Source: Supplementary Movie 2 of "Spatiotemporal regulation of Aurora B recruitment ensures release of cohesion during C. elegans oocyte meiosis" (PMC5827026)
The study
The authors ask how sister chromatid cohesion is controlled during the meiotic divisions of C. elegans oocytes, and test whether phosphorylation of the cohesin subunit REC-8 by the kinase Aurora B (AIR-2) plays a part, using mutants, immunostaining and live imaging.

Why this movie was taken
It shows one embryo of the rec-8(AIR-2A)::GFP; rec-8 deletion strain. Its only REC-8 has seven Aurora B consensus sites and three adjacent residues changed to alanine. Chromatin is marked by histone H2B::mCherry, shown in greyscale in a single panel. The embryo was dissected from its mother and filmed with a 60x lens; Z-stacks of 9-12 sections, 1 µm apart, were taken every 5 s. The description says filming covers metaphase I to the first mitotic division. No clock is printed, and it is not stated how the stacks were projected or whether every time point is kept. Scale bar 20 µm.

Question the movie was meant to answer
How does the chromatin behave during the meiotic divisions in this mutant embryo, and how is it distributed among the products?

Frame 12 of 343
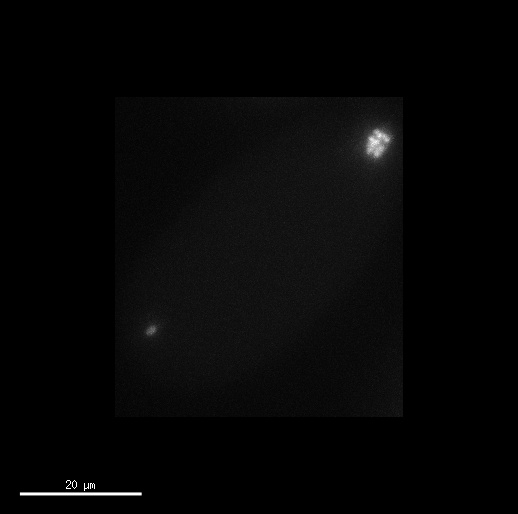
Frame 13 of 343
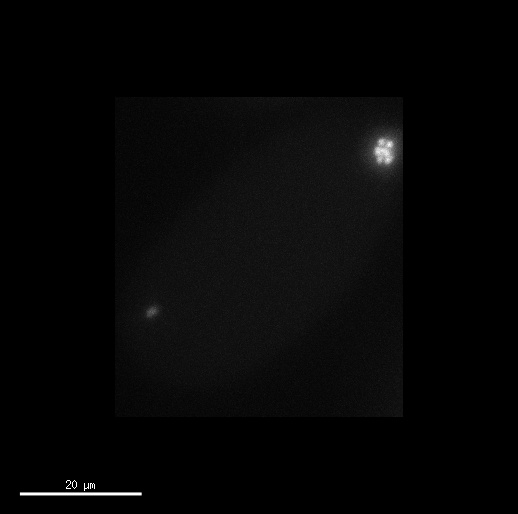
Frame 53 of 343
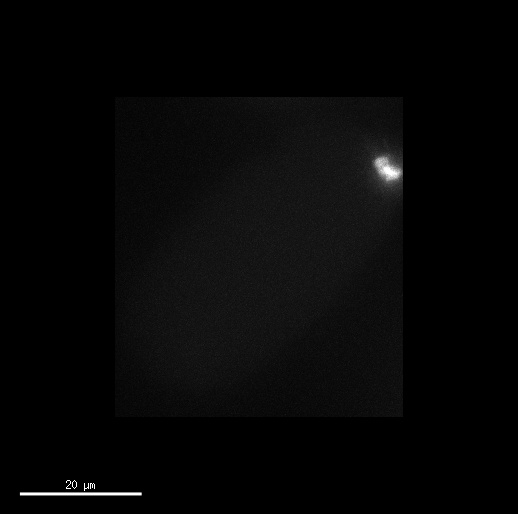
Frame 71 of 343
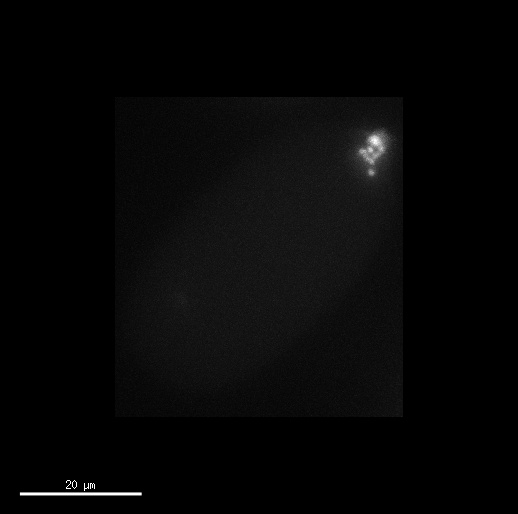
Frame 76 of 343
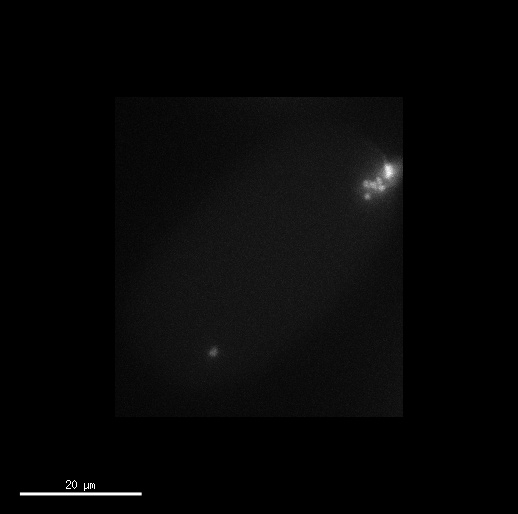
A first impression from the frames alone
Anaphase I sets stay joined by a chromatin strand and stall about 3 µm apart. Seen: two bars of chromatin part, keep signal between them (clear at 40), hold at about 3 µm, and still seem joined after the group turns (61-76). The notes report no strand at this spacing in the paper's wild-type movie, where the sets pass 6 µm. Inference: REC-8 that cannot be phosphorylated at the candidate AIR-2 sites leaves some cohesin uncleaved, so homologs are dragged apart under tension. Alternatives are entangled DNA, or a tilted axis with halo from two bright sets. This is the most direct candidate phenotype.

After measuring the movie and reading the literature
Anaphase I chromatin bridge is real, already reported
In the one filmed egg of this worm mutant, a thread of chromatin joins the two chromosome groups as they part in the first meiotic division, as the authors themselves mark with arrows, but the impression that the groups stop about 3 µm apart is not established.

Three tests the full claim needs cannot be run here: distance in 3D, REC-8 in the strand, and a second mutant embryo. What follows is one mutant embryo against three control embryos of other genotypes.

In this egg, whose only REC-8 lacks candidate AIR-2 phosphorylation sites, the homolog sets do not part cleanly. In frames 34-48 a thin line of histone signal joins the facing ends of the two bars. In 15 of 15 frames its ridge is higher than in every control frame at matched spacing: about 0.29 of set brightness against 0.12 in wild type, 0.17 in rec-8 null and 0.12 in htp-1 Y8F. Other measures are less clean: valley brightness beats all controls in 10 of 15 frames, narrowness in 7 of 15, and the halo-sum test touches control values. The thread is real in this embryo; glare is unlikely. Later the oocyte set still seems linked to the polar body, and the path between them is brighter than in control anaphases at similar spacing, but one control scores as high by simple overlap, so lasting linkage is not proved here.

The stall is not established. Up to frame 48 the sets keep moving, from 13.7 to 17.5 px, more slowly than wild type and rec-8 null but no more slowly than htp-1 Y8F. At frame 49 the image jumps and the distance falls to 11 px at once, as a roll, shift or missing time points would cause. It then grows to 22.8 px. All 3 controls reach 37.9-43.6 px, so a shorter final separation is possible, but a projection after a turn cannot show it. The wild-type scale bar is implausible, so pixels were compared.

Cohesin not fully released is the best explanation, about 0.7, and is inference for this movie. Support comes from the authors' PP1 test, where mutant REC-8 resists release, from the need for AIR-2 to remove short-arm REC-8 and from yeast non-phosphorylatable Rec8. Entangled DNA would look alike, 'uncleaved' is unproven, and drag under tension is untested.

The core is already published. The text reports anaphase bridges, Fig. 1h marks them in this very embryo at three stages, and the movie description tells viewers to note the threads. Figs 2 and 8 and Supplementary Fig. 1 add no distance data. Rank it low.

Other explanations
Rivals for the thread: (1) halo of two bright sets, about 0.03: ridge shape in 15 of 15 frames argues against, though the halo-sum test alone is borderline; (2) DNA entanglement or unresolved recombination intermediates, about 0.15: H2B cannot separate it from cohesin; bivalents form normally (6.04 bodies, Fig. 1f); (3) one stretched or wrongly attached bivalent unrelated to the missing phosphates, about 0.1: wild-type REC-8::GFP rescues, and only one mutant embryo is available. Rivals for the stall (a separate question): (4) tilt after the turn at frame 49, about 0.6 as a large contributor: one-step fall in distance, but it cannot explain the thread at 34-48; (5) dropped time points at 49 and 76, possible, no clock to check; (6) true shortened separation, about 0.25, see novel case.

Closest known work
PMC5827026 (source, opened): same embryo, same thread, same explanation; left over is only the distance measurement. PMC2994640 (opened): budding yeast Rec8 with 24 phosphosites changed to alanine resists cleavage and hinders chiasma resolution; same principle, other kinases (CK1, DDK) and organism, stronger block. PMC4174578 (opened): C. elegans AIR-2 is needed for REC-8 removal from short arms; no phosphosite-mutant bridge in passages read. PMC9632809 (opened): C. elegans cohesin mutants filmed in meiosis; no such bridge in passages read. PMC2562520 (abstract only): condensin II mutants give anaphase I bridges in Drosophila males; same look, other cause.

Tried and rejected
View_frames crops fell outside the image or were black, so pictures were made in Python. No duplicate frames; a coarse jump test found nothing, a smoothed-embryo test found jumps at 13, 29, 49, 58, 76. Automatic embryo outline failed for rec-8 null. Valley ratio and ridge width separate only 10 and 7 of 15 frames from all controls, so the claim rests on ridge height. The halo-sum test is borderline. Brightest-path test for a lasting bridge fails its control: htp-1 Y8F frames 100-135 score 0.68 by overlap. Two-group clustering after frame 64 is unreliable. A claim that chromosome scatter is on time (about 36 frames after onset here, about 40 in wild type) was dropped, as it crosses jumps with no clock. Micrometre comparison with the wild-type bar was rejected.

